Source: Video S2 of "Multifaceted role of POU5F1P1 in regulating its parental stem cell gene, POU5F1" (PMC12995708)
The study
The authors compare PG1, a human retrogene, with its parental gene OCT4A, a stem cell transcription factor. The two predicted proteins are very similar in sequence. They express tagged versions in cultured cells and ask how each protein behaves.

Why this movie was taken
Human embryonic kidney HEK293A cells were transfected with a plasmid encoding PG1 fused to EGFP and followed live by time-lapse microscopy. A companion movie shows EGFP-OCT4A. Green is EGFP fluorescence, reporting the amount and position of the fusion protein; it is overlaid on grey Gradient Contrast transmitted-light images showing all cells, transfected or not. Single panel, one image every 30 min. Scale bar 100 µm. No clock is printed, and the time after transfection of the first frame is not stated.

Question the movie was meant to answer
How bright is the EGFP-PG1 signal, where in the cells is it, does it change over time, and what is the condition of the cells during filming?

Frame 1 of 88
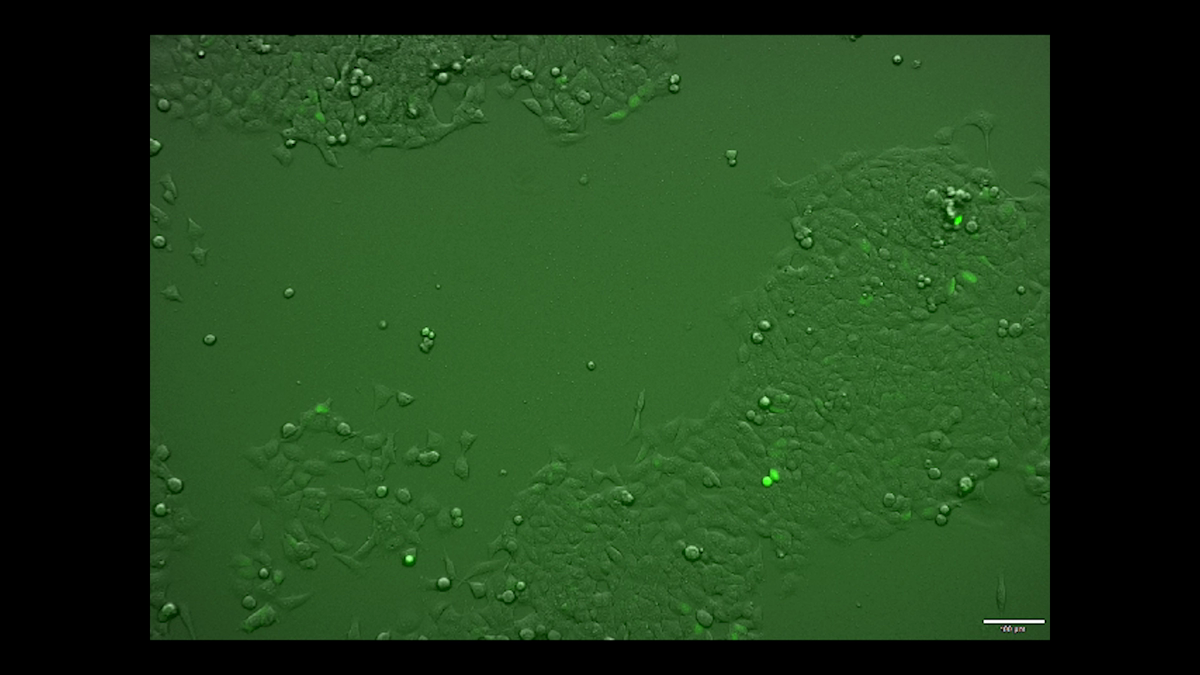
HEK293A cells are adherent, epithelial-like cells that spread and grow as cohesive islands. Here they form dense sheets, a looser colony and a few scattered single cells, with nearly half of the substrate left open to migrate and divide into. Only cells whose nuclei receive the plasmid can transcribe it and make EGFP-PG1, so untransfected neighbours serve as built-in controls. The signal in each cell reflects synthesis and EGFP maturation minus degradation and dilution by division. OCT4A normally works in the nucleus, binding DNA through its POU domains. The file's 88 frames hold 44 different images, each shown twice, so at one image every 30 min the movie covers about 21.5 h. It asks whether the similar PG1 protein accumulates, where it goes and how its host cells fare.

At the start, a small minority of cells contain clear EGFP-PG1, and most of those are dim; the even glow over cell-free substrate is background. Several expressing cells are flat and attached, including one at the tip of the loose colony, but nuclear and cytoplasmic signal cannot be separated reliably at this scale. Some of the strongest signal comes from compact, rounded cells, where a thicker cell body concentrates fluorescence. These may be dividing, detaching or dying. Many non-fluorescent cells are rounded too, and clumps of small round bodies on the dense sheet are probably dying cells, so rounding cannot yet be attributed to PG1.

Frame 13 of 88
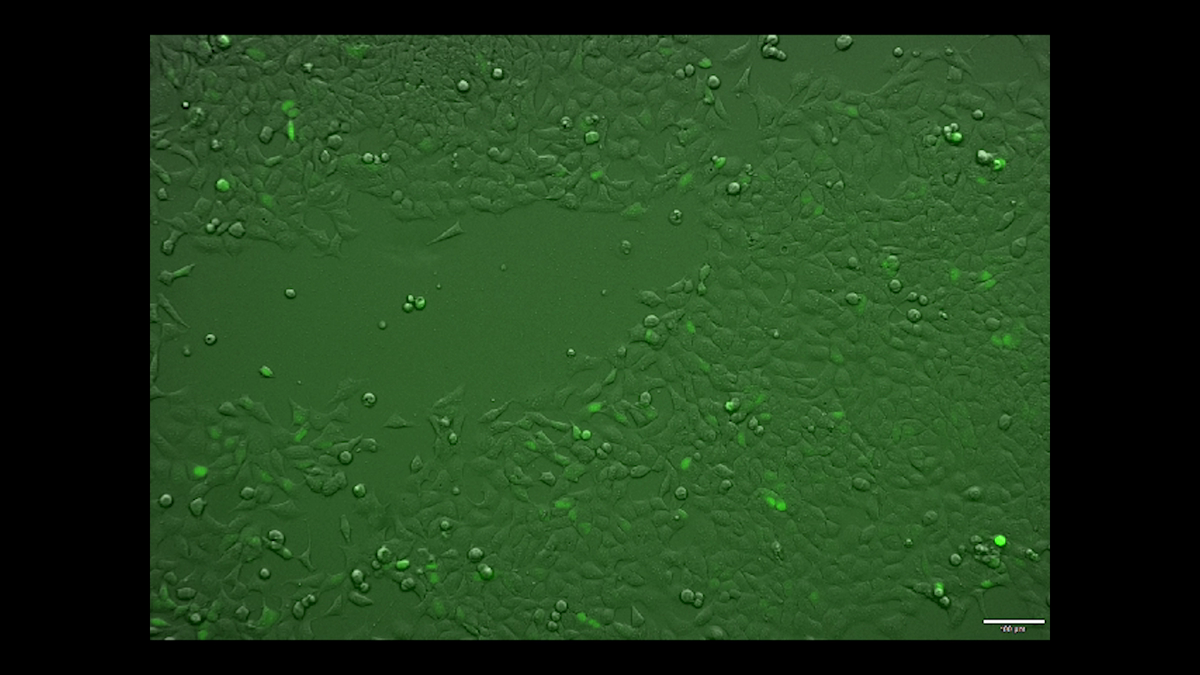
Over these 3 h the HEK293A islands spread and fuse. The upper sheet joins the right-hand one, and the loose colony merges with the sheet beside it. Both sides of the main gap advance by roughly 140-160 µm and bare substrate falls from about 44% to 15% of the field, far too fast for division, so crowded cells are probably flattening and crawling into free substrate while some divide.

EGFP-PG1 becomes detectable in about three times as many places, mostly weakly, consistent with new protein accumulating after transfection. Levels are not rising in every cell, though: the bright pair in the right-hand sheet stays together, attached and looking flatter, then loses about a third of its peak signal. Above it, next to a round cell, one expressing cell gives way to two slim ones, which later fade, suggesting division and dilution, perhaps with protein turnover. Several flat cells hold compact oval signal that could be nuclear, but this remains unresolved.

A bright cell at the lower sheet edge stays round for about 2 h among debris. That is somewhat longer than dividing neighbours stay round, so death or detachment is more likely than mitosis, but not yet certain. Survival of the bright pair argues that strong signal does not always mean imminent death.

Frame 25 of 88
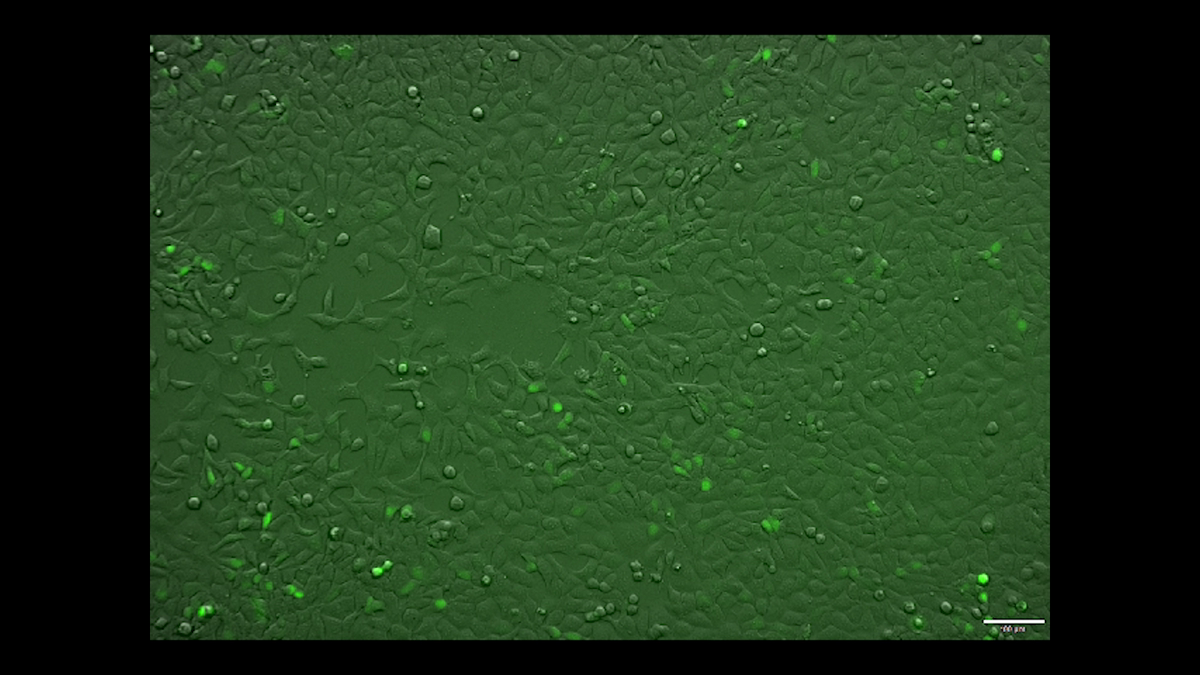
The HEK293A cells have nearly closed the open substrate. Cells on both sides of the gap advance by another 100-130 µm in 3 h, and elongated cells bridge its narrowing middle, leaving small bare patches that make up only about 3% of the field. Crawling and spreading probably do most of this, while division supplies cells: many non-fluorescent cells in the right-hand sheet round up, some with a visible chromosome plate, then appear as pairs and flatten again. They are caught round in one to three successive images, or about 0.5-1.5 h, as expected for mitosis.

EGFP-PG1 strengthens more than it spreads. The number of detectable patches hardly changes, but the brighter ones roughly double, especially below the gap and in the lower-left sheet. This suggests synthesis still outpaces loss in some cells, though compaction also concentrates protein. Expression remains patchy and mostly modest.

The familiar pair stays attached, dimming further and then partly recovering, with compact oval signals side by side. These could be daughter cells or two nuclei, so nuclear localization remains unproven. The very bright cell at lower right has now been round for about 5 h, strengthening the case for dying or detachment; its retained EGFP suggests its membrane has not fully ruptured.

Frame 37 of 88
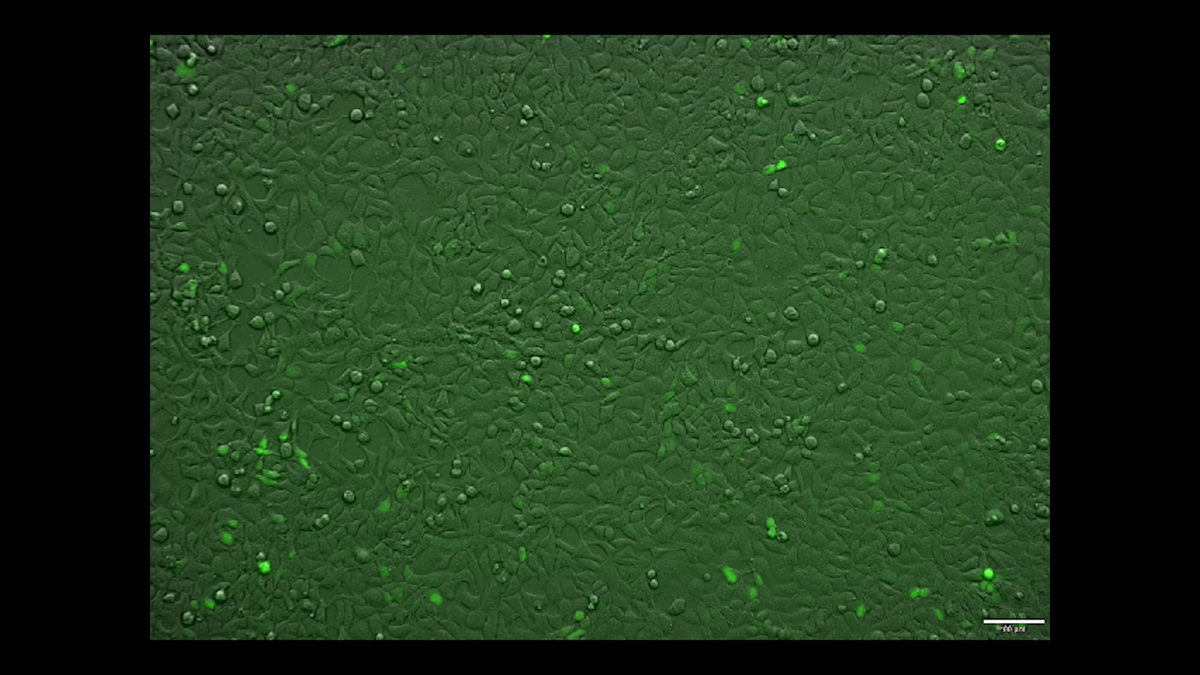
The HEK293A sheet closes its main gap in roughly the first 1.5 h, and what follows is mostly crowding and rearrangement. Stretched cells from both sides meet and pack together along the seam, leaving only small bare patches on the left. More round cells now sit on the layer, mostly without EGFP. Pairs probably include dividing cells, while lasting clumps suggest detachment or death; crowding or transfection stress could contribute, so PG1 need not be the cause.

EGFP-PG1 remains patchy, with no clear rise across the population. In the lower-left sheet, two neighbouring expressing cells shorten, brighten and press together into what looks like one compact body, then draw apart again as two attached cells, all within about 2 h. So signal can be concentrated by a passing change of shape and contact. Slender expressing cells gather nearby, still attached. Another bright cell below them has stayed round for about 3 images, or 1.5 h, which a slow mitosis could still explain. The familiar pair also looks more compact and a little brighter. The lower-right round cell stays bright at about 8 h. Nuclear localization remains unresolved.

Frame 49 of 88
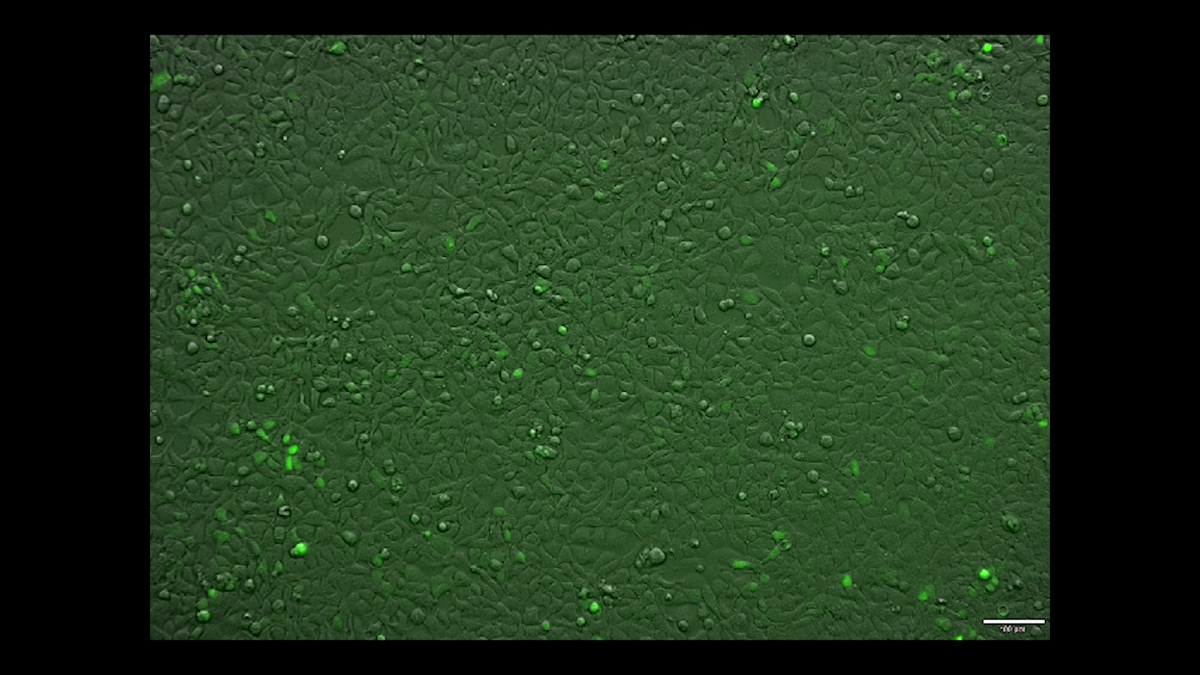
The HEK293A cells complete a nearly continuous monolayer. Those bordering the last bare patches on the left stretch thin processes across them and fill most of the space within about 2 h. Once free edge is gone, further growth probably makes cells pack more tightly, and they now look smaller and more close-set there. Scattered round cells and clumps persist, mostly without EGFP, so division, shedding or death is not confined to expressing cells.

EGFP-PG1 still varies cell by cell, with no overall rise. In the lower-left cluster, two slender expressing cells lying end to end shorten within half an hour into two bright cells side by side, and stay bright and attached for the remaining 5 to 6 images, about 2.5 h. They were already separate cells, so contraction rather than a division at this moment explains the change. The familiar pair dims by roughly a fifth, consistent with turnover, dilution or further flattening.

The bright cell below the cluster remains round, now for about 4.5 h, while shifting some 70 µm, so it is probably loosely held. The lower-right one stays bright at about 11 h. Its signal is close to the display maximum, so a slow loss of EGFP could be hidden. Nuclear localization remains unresolved.

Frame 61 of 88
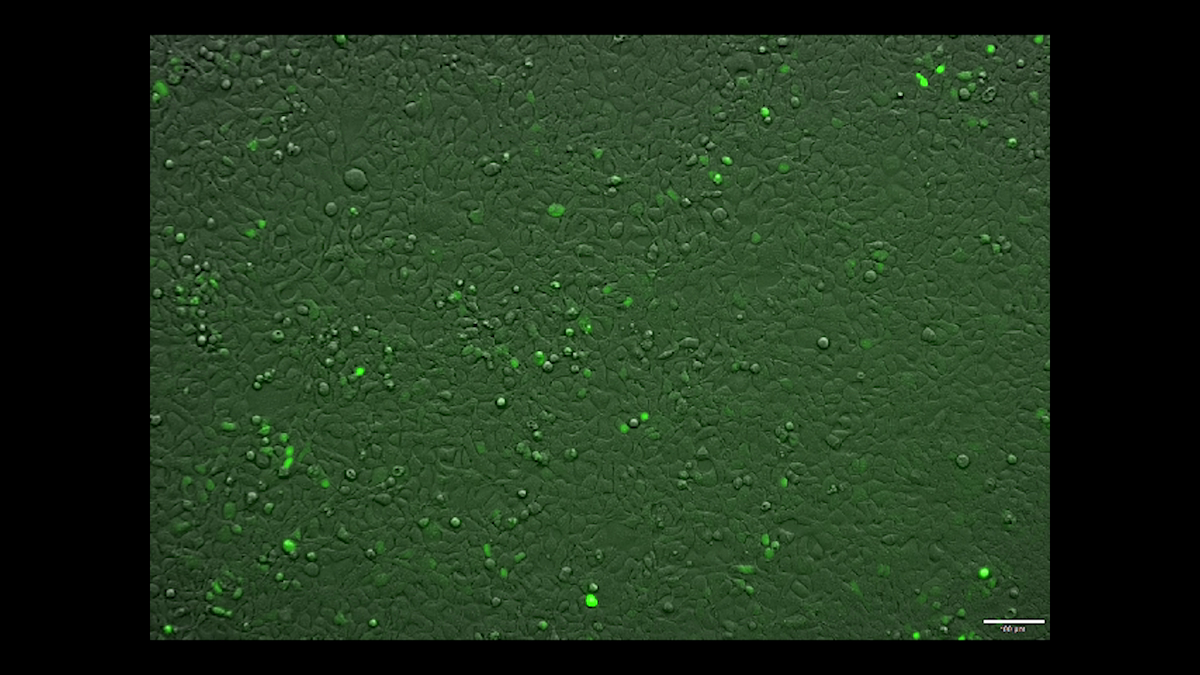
The HEK293A monolayer stays closed and attached over these 3 h, but keeps producing round cells, notably across its left and middle parts. Most lack clear EGFP-PG1. In the upper left, a giant flat cell, some 60-70 µm across and without clear signal, rounds up in the last half hour into a smooth body about 38 µm wide. Its size suggests a polyploid or multinucleate cell, and rounding without detaching suggests entry into mitosis, though swelling is possible. Crowding, transfection stress or both may contribute to shedding elsewhere.

EGFP-PG1 brightens in individual cells rather than across the sheet: bright patches rise from about 20 to 35. A cell above the lower-left cluster becomes compact and bright within about 1 h, then stays so for about 2 h, so contraction probably concentrates existing protein, perhaps with new synthesis. Bright compact cells also appear in the upper right and persist for about 2 h, longer than dividing neighbours usually stay round. The elongated cluster cells nevertheless stay bright and attached, and the familiar pair is still in place.

The bright cell below the cluster barely moves and turns angular at times, weakening my loosely held reading. The lower-right cell remains round and bright at about 14 h. Nuclear localization remains unresolved.

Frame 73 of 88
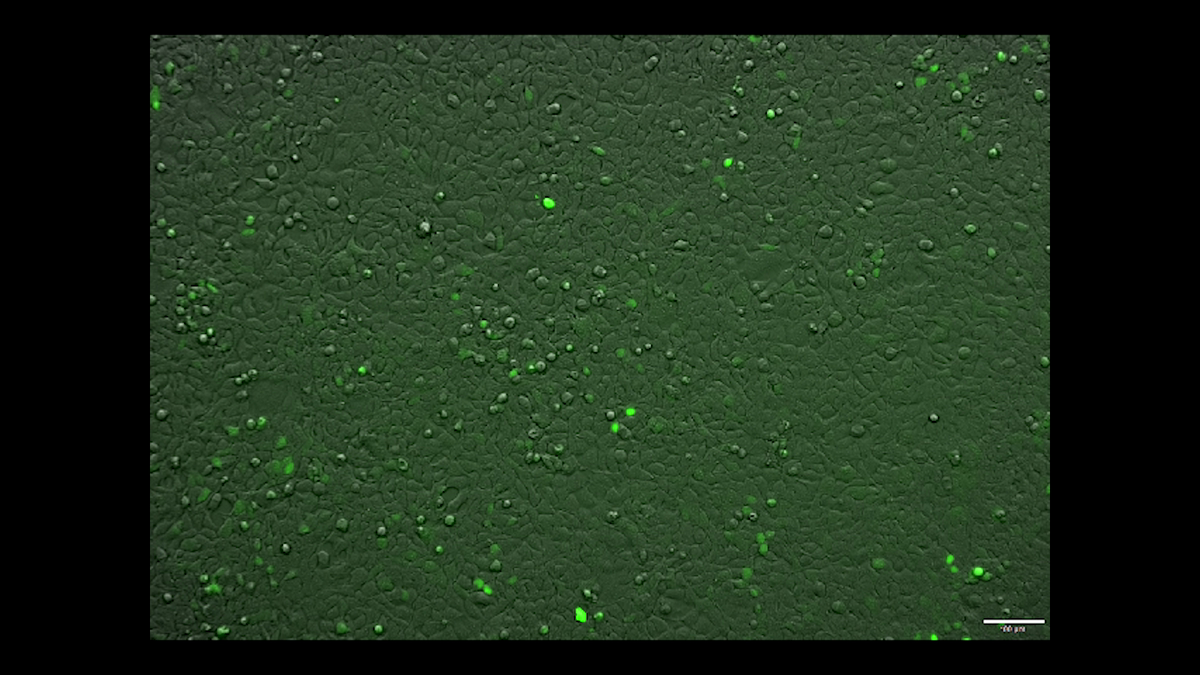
The HEK293A monolayer stays closed and confluent, while individual cells contract, relax, divide or let go. The giant rounded cell in the upper left, which lacks clear EGFP-PG1, stays round for about an hour, then becomes a rosette of roughly six small lobes, and half an hour later its place holds only low, spread cells. This is probably a multipolar division followed by respreading; polyploid cells with extra spindle poles can divide this way (in other cell types, PMC3208627). Violent blebbing is the alternative.

A flat EGFP-PG1 cell in the upper middle shrinks into a compact, much brighter body over about 3 h. That slow change suggests concentration of existing protein, perhaps with new synthesis. The opposite happens elsewhere: the compact upper-right cells and the elongated lower-left cells dim and look broader while staying in the sheet, so brightening and compaction are not necessarily a death sentence. A bright body at the lower edge turns irregular and lobed, which could be blebbing.

The bright cell below the lower-left cluster shifts and is gone from its place within about 1.5 h, restoring my loosely held reading. Bright cells also turn up briefly in scattered places, probably detached cells drifting over the layer.

The lower-right cell remains compact and bright at about 17 h. EGFP-PG1 shows no overall rise, many round cells lack it, and nuclear localization remains unresolved.

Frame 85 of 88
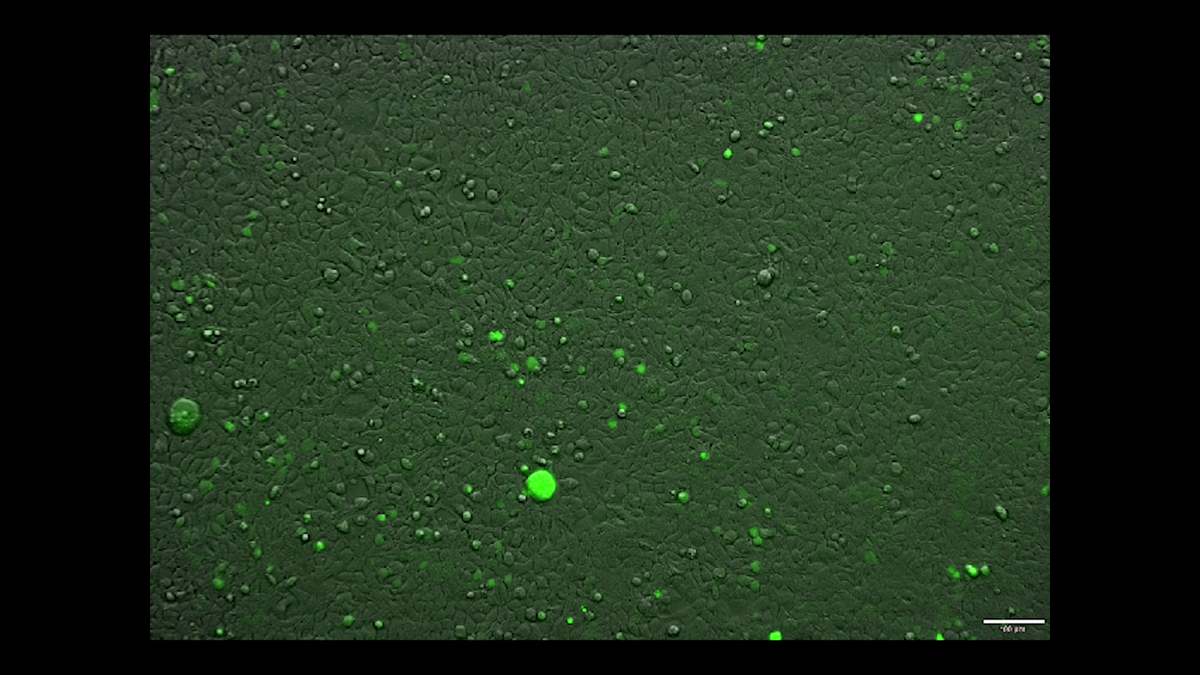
The HEK293A monolayer stays closed, but cells above and within it show several fates. The compact EGFP-PG1 cell in the upper middle drifts some 250 µm across the layer in about 2 h and then is gone, so its contraction ended in detachment. At the lower edge, the lobed bright cell is replaced within about 1.5 h by small bright fragments that linger for the rest of the interval, the best sign of death so far; apoptosis is likely but untested. By contrast, two compact cells near the centre dim while holding their places, consistent with EGFP-PG1 loss or cell flattening. Another giant flat cell, itself without clear signal, rounds up to about 40 µm and then shrinks among small bodies; division or death could explain that.

Late on, two rounded bodies about 50 µm across appear between one image and the next. The evenly bright one moves roughly 330 µm in half an hour, too fast for crawling, so it is floating over the layer. The dimmer, grainy one lies at the left and shifts only about 40 µm. Detached giant cells, swollen or fused cells, or clumps are possible; their sudden brightness is not new synthesis in the sheet.

The lower-right cell is still bright at about 20 h but is no longer round: it stretches and becomes lobed beside other bright bodies, consistent with slow breakdown or late movement. EGFP-PG1 remains patchy, and nuclear localization unresolved.

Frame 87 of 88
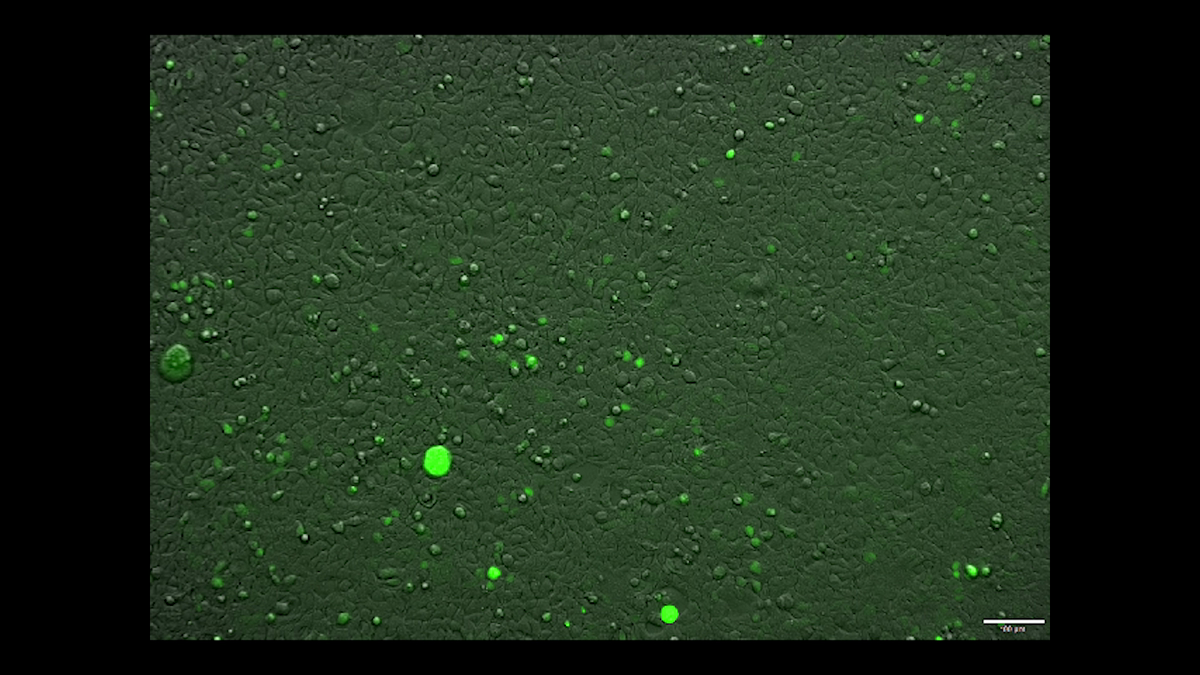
The HEK293A monolayer holds its place over this half hour while loose material drifts across it. The large, evenly bright body moves about 180 µm toward the left, and a smaller bright one about 30 µm across near the lower edge, apparently the body cut off there in the previous image, shifts by the same distance in the same direction. That shared path suggests medium flow rather than crawling. The grainy body moves by roughly 90 µm but nearly at right angles to the other two, so it is loose too, while flow must differ across the field or act on it differently. Another bright body about 20 µm wide also appears. Their strong signal is close to the display maximum and shows no internal detail, so single cells, fused cells, clumps or fluorescent debris remain possible.

Near the centre, an already compact EGFP-PG1 cell contracts further and brightens by about a third in place, probably concentrating existing protein; mitosis or early detachment could explain it. The lower-right cell is still bright at about 20.5 h after it first stood out, though now lobed rather than round.

By 21.5 h into filming, EGFP-PG1 remains patchy, with nuclear localization unresolved. Most cells form an intact layer, and rounding among cells without signal prevents blaming PG1 for the losses.

